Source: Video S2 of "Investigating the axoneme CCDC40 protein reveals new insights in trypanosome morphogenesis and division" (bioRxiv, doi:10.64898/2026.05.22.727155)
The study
The authors use tetracycline-inducible RNAi to deplete CCDC40, a coiled-coil protein of the flagellar axoneme, in cultured procyclic Trypanosoma brucei, and examine flagellum structure, flagellum length, motility, cell shape and division. Each cell has a flagellum attached along most of the cell body.

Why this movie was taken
It compares live CCDC40 RNAi (1-500) cells without tetracycline (-Tet, top, RNAi not induced) and after 48 h with tetracycline (+Tet 48H, bottom, RNAi induced). Left panels: low-magnification fields (10x objective), with cells in suspension in a chamber between slide and coverslip. Right panels: higher-magnification views. Images are greyscale transmitted light, with no fluorescent marker. The low-magnification recordings are described as 512 frames at 200 ms intervals with 2 ms exposure; the timing of the high-magnification panels is not stated. No clock is printed, and this file has fewer distinct frames than the described recording, so real time per frame is uncertain. Scale bars 10 µm.

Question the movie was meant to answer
How do cells and their flagella move with and without induction of CCDC40 RNAi, in whole fields and in individual cells?

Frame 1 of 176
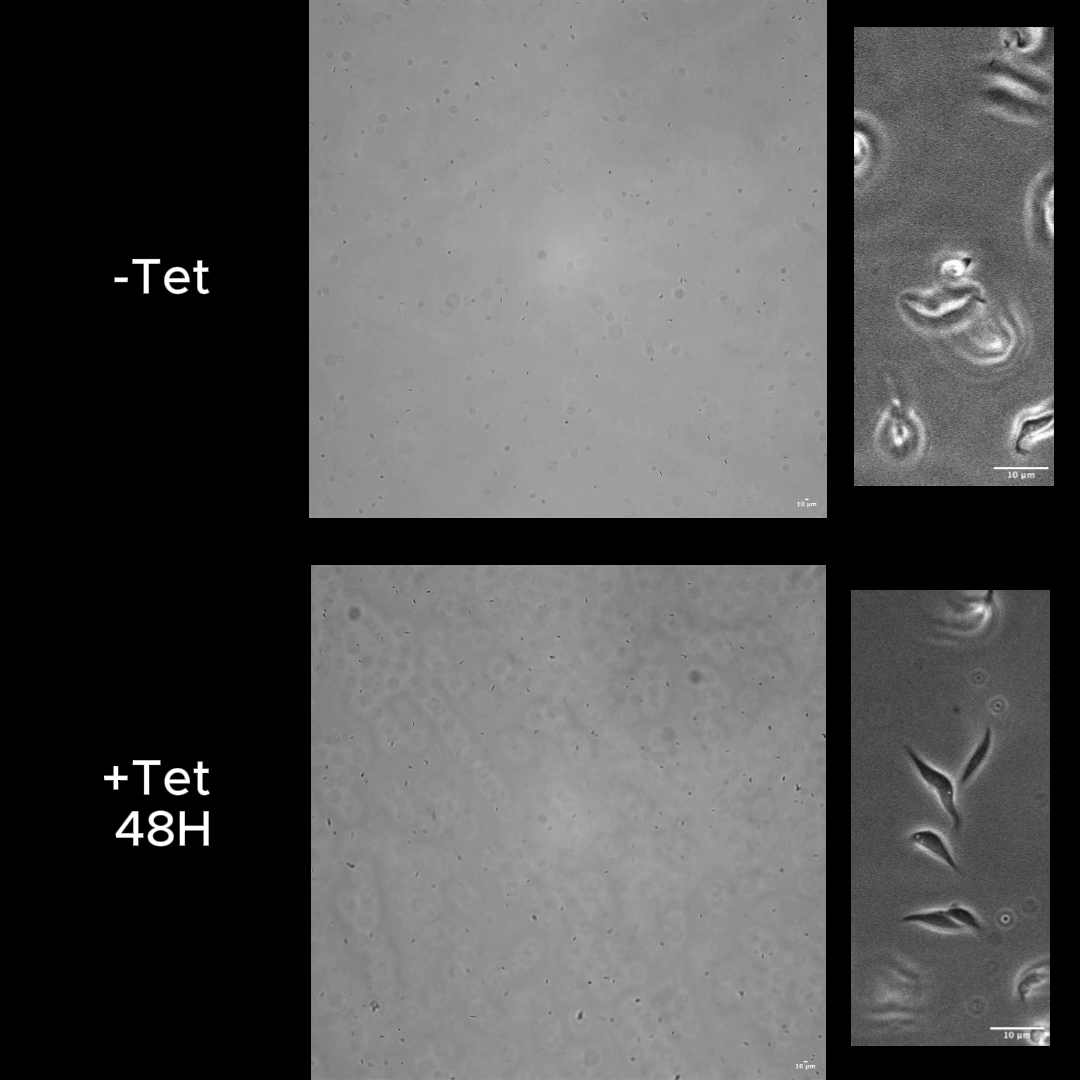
Procyclic *Trypanosoma brucei* swims with a single flagellum that emerges near the cell's posterior and runs along the body to a free tip at the anterior. Dyneins on its 9+2 axoneme slide neighbouring doublet microtubules, and the axoneme's internal links turn that sliding into bending. In trypanosomes, waves usually start at the tip and travel toward the base, pulling the cell forward tip first, and because the flagellum is attached, each bend also twists the body. In other organisms, CCDC40 works with CCDC39 as a ruler that sets the 96-nm repeat, placing inner dynein arms and the regulatory complex; without it, beating is weak or uncoordinated. The experiment asks whether trypanosomes depleted of CCDC40 can still beat and swim.

One frame cannot show motility, so this is only the starting arrangement. Uninduced cells lie at many depths and tilts, several blurred into haloes, as expected of cells free in suspension. After 48 h of RNAi, several slender, tapered cells lie flat in one plane, perhaps settled because they swim poorly, although focus choice could explain this too. Two induced bodies overlap, and two others nearly touch; these could be incompletely separated daughters or chance neighbours. Both wide fields contain scattered cells, whose displacement will be the test.

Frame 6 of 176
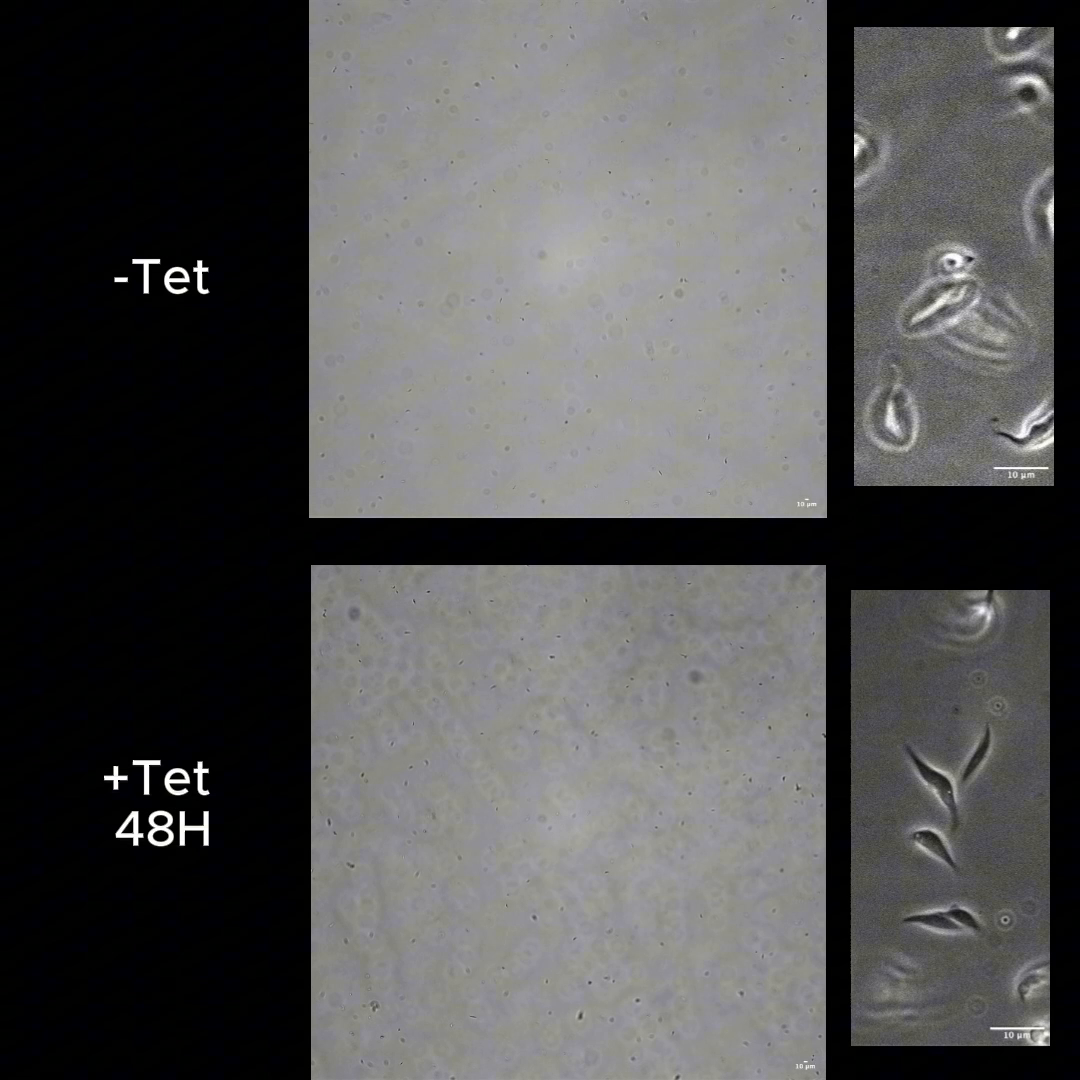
The uninduced cells are actively bending and rolling, which fits axonemes generating strong bends that are passed to the body through the flagellum's attachment. At the field's edge, one cell's thin end, probably the anterior with its flagellar tip, swings from a hook to an outstretched position, roughly 7 µm away. The central cell goes from a crescent to a straighter, tilted spindle, and a cell above turns from elongated to ring-like, probably as it rolls toward end-on. These changes come in a single step and then hold, probably because the file repeats images, so wave direction and beat rate cannot be read.

The induced cells keep nearly the same outlines and positions, with only slight shifts at their tapered ends. That contrast is consistent with weakened bending after CCDC40 depletion, but settling on the glass could also restrain them. The overlapping bodies have not separated. In the wide fields the difference already appears: focused uninduced cells shift by about 0.8 µm (median) in this one step, induced cells by about 0.1 µm. Bending alone could move an outline that far, so swimming is suggested but not yet shown.

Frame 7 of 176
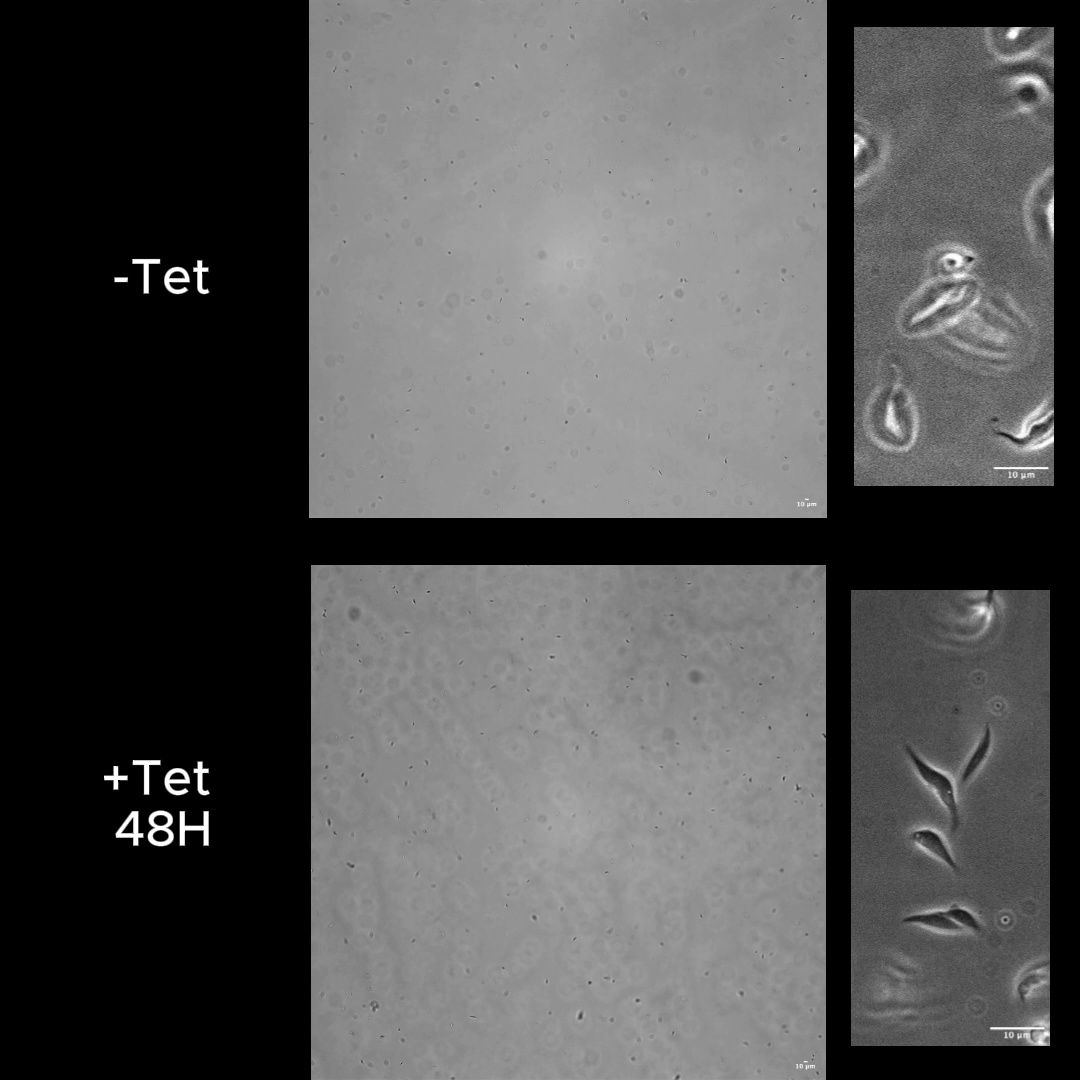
Neither population visibly changed over this interval. The uninduced cells keep exactly the poses they reached at the last step: the cell at the field's edge still holds its thin end outstretched, and the central spindle and the ring-like cell above it have not turned. Cells in both wide fields also stay where they were; only the image encoding differs.

Procyclic trypanosomes elsewhere beat many times per second, so a pause shared by every uninduced cell at once is very unlikely to be biological. This strengthens the earlier suggestion that the file repeats images. The stillness of the CCDC40-depleted cells across this same interval is therefore no evidence of weak beating. A fair comparison needs steps in which the uninduced cells move, and the overlapping induced bodies can be judged as joined or separate only over such steps.

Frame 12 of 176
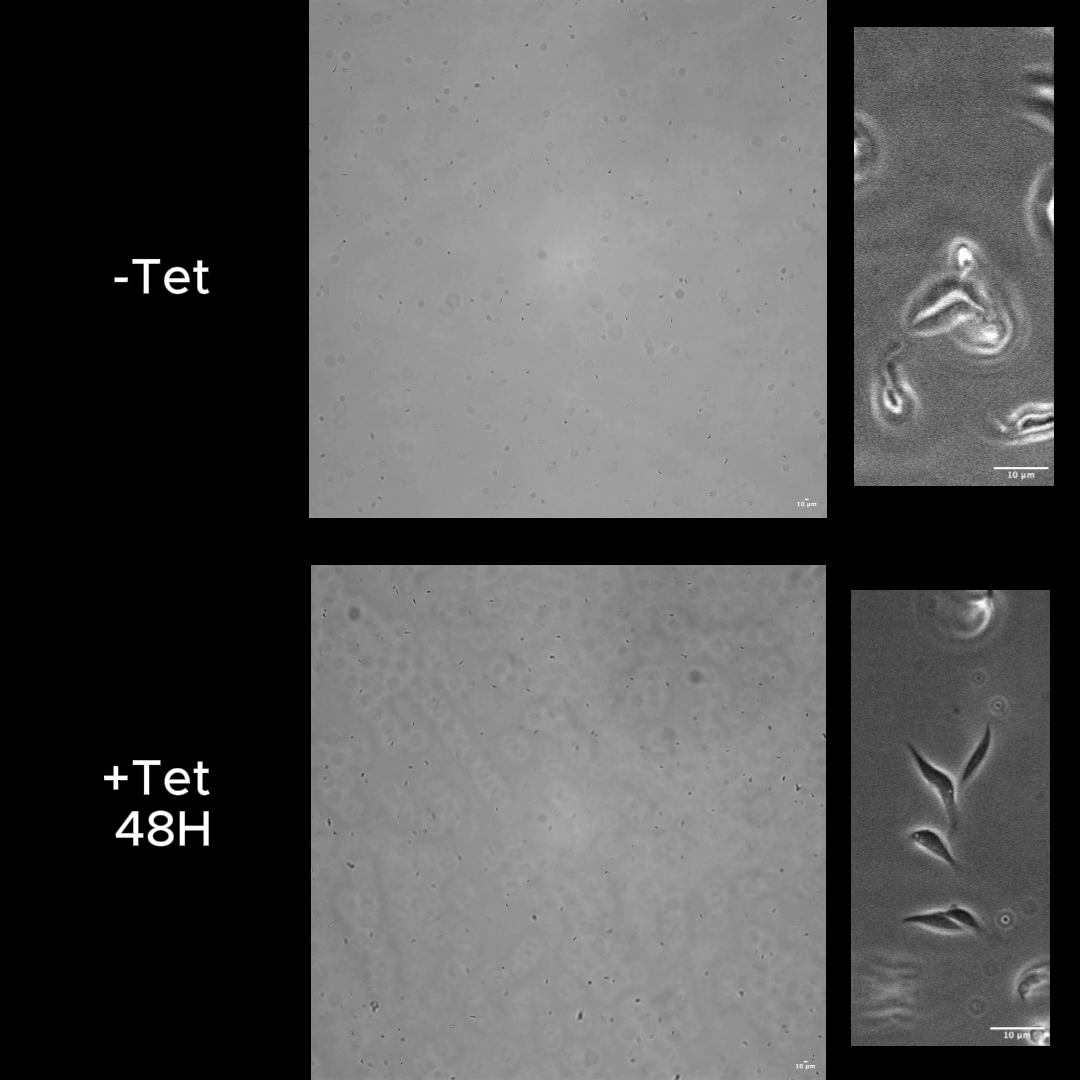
The uninduced cells keep deforming through two separate steps, as expected while axonemal bends are passed to the attached body, and one begins to swim. The cell below lengthens its slender, probably anterior end into a wavy thread as its body moves about 4-5 µm toward that end, so the probable flagellar tip leads. The central cell folds from a straight spindle into a hook, then opens into an arch whose thin end reaches over its blurred neighbour, and the compact cell just above it changes from ring-like to oval, probably by rolling.

Across the same steps, the flat induced cells shift only slightly at their tapered ends, so this is a fairer sign of weakened bending than the earlier stillness, provided both panels share one timing. CCDC40-depleted cells are not all inert, however: the blurred cells at the upper edge and lower corner change pattern, so they probably still move, and contact with the glass may partly restrain the flat ones. The overlapping bodies stay together, joined or not. In the wide fields, focused uninduced cells shift by a median of about 1.5 µm and induced cells by only about 0.2 µm.

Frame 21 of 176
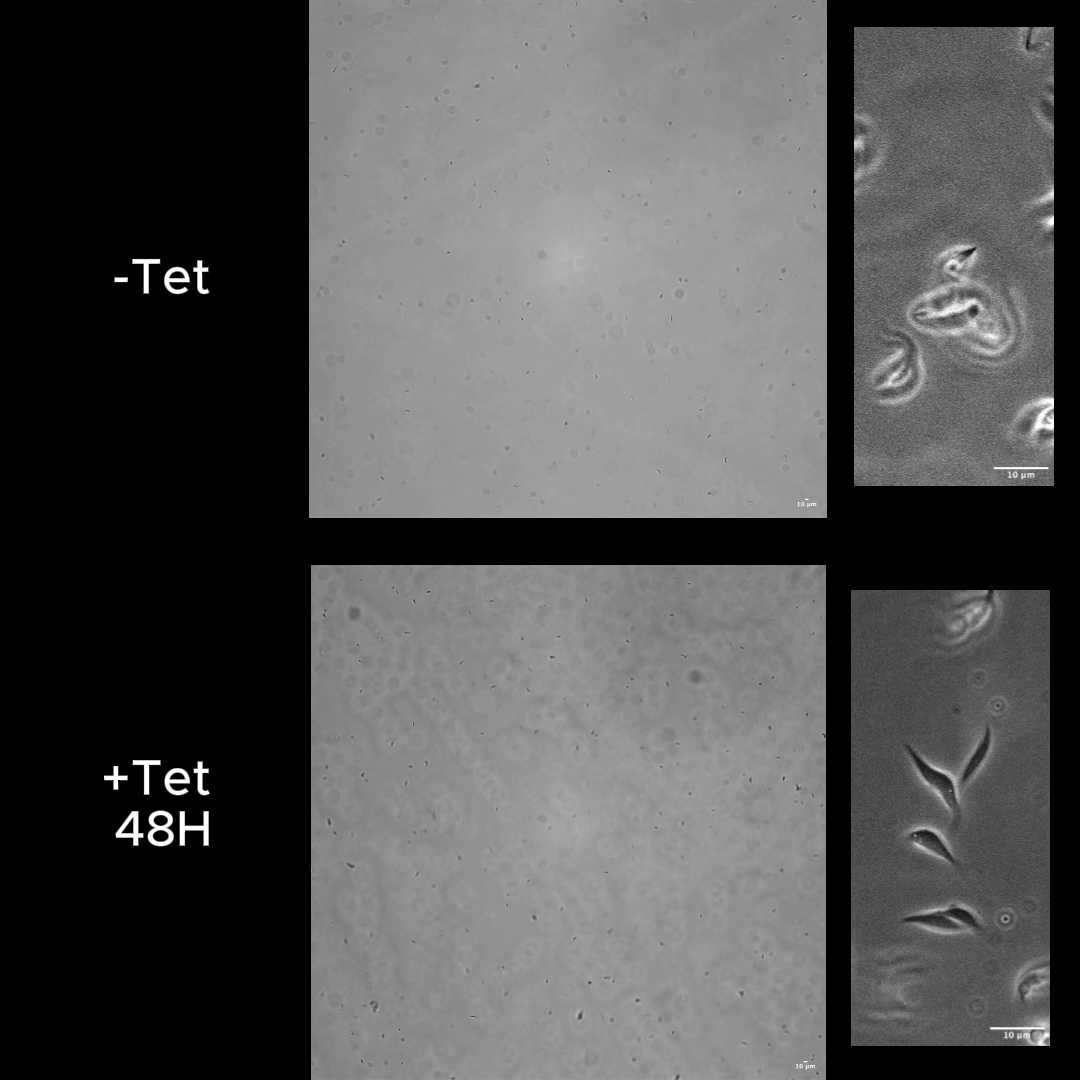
The uninduced axonemes keep bending their cells over two successive steps, and the cell below keeps swimming tip first. Its slender end, probably the anterior and flagellar tip, swings into a curve over a body that broadens and tilts, while the body advances about another 5 µm. The central cell relaxes from an arch into a nearly straight spindle as its thin end shortens into a dark spot, probably by tilting toward end-on. The compact cell above brings a pointed end into focus. A cell also comes into view at the upper edge, but whether it swam or only swung there is unclear.

After CCDC40 RNAi, the flat cells keep their shapes and positions through the same steps; only their tapered tips shift slightly, consistent with feeble bending. The blurred cell at their upper edge, however, changes from a crescent to a lobed form, so some depleted cells still turn or bend, actively or by drifting. The overlapping bodies remain together. In the wide fields, the median shift is about 1.7 µm in focused uninduced cells and 0.2 µm in induced ones, matching the close-ups.

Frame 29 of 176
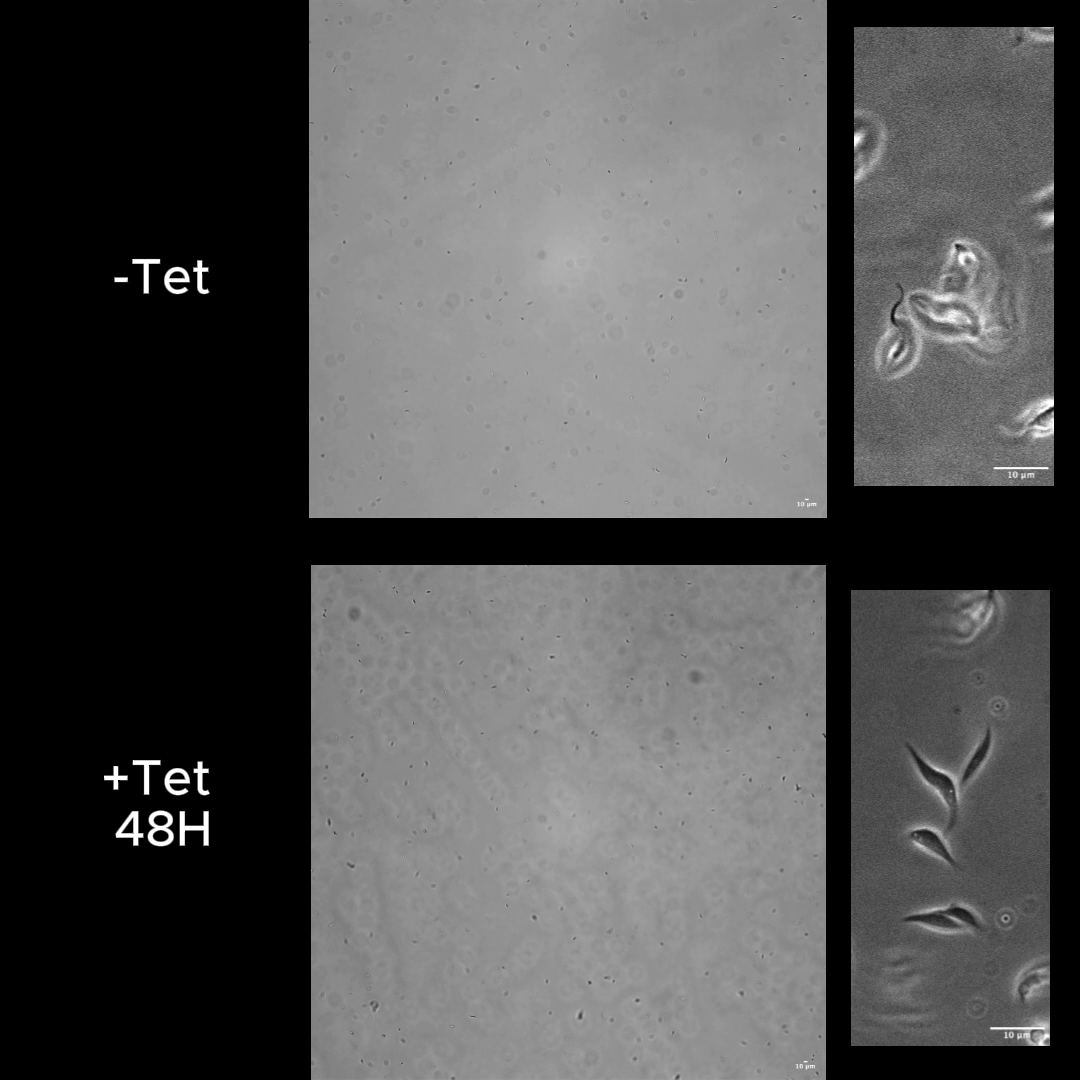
The uninduced axonemes are still bending strongly, and one now shows the form of the bend. The lower cell uncurls its slender end, probably the anterior and flagellar tip, first into a short upright wave and then into a sharp S about 8 µm long. Two opposite curves coexisting along it are what a bending wave would produce, rather than one rigid swing, although its direction cannot be read. Its body advances about 5 µm toward that end, so the bending is propulsive. The cell above turns end-on and then lengthens again, the central spindle tilts, and the cell at the edge puts out a thin end.

In the flat CCDC40-depleted cells, bending stays confined to the ends: the lower tail of one cell curves by only about 1 µm, and the overlapping bodies stay together. The blurred cell at their upper edge spreads into a fan and then re-forms lobes, so motion is not abolished in every cell. In the wide fields, focused uninduced cells shift by a median of about 1.3 µm, induced cells by about 0.2 µm.

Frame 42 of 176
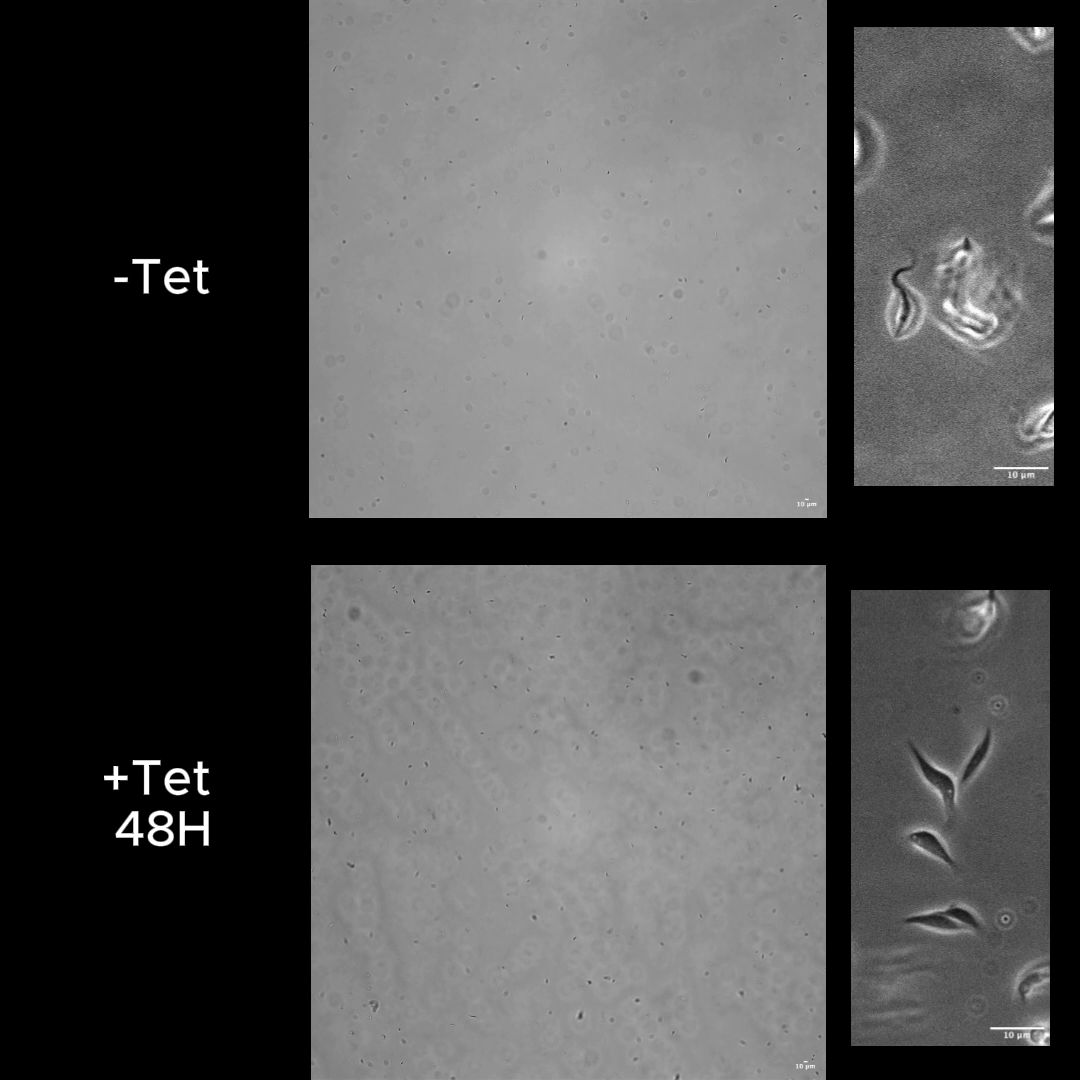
The lower uninduced cell keeps making net progress, with its axonemal bending apparently pulling it forward. Its slender end passes from an S to nearly straight, fades out of focus as a wavy thread, then returns as a hook, while its body advances about 7 µm toward that end. Travel led by the probable flagellar tip fits tip-to-base waves, although wave direction is still unresolved. Meanwhile, the central cell dissolves into its blurred neighbour's halo, probably by tilting or changing depth, and the pointed end above swings.

After CCDC40 RNAi, the flat cells stay in place over the same three steps. One cell's lower tail straightens slightly, so local bending persists without translocation; weak or poorly coordinated beating could explain this, as could adhesion. The upper-edge cell compacts and the blurred pattern near the lower corner shifts, so depleted cells differ in how much they move. The overlapping bodies stay together. In the wide fields, focused uninduced cells shift by a median of about 1.4 µm and induced cells by about 0.3 µm; two induced cells are exceptions and creep about 3 µm, so a few may still swim.

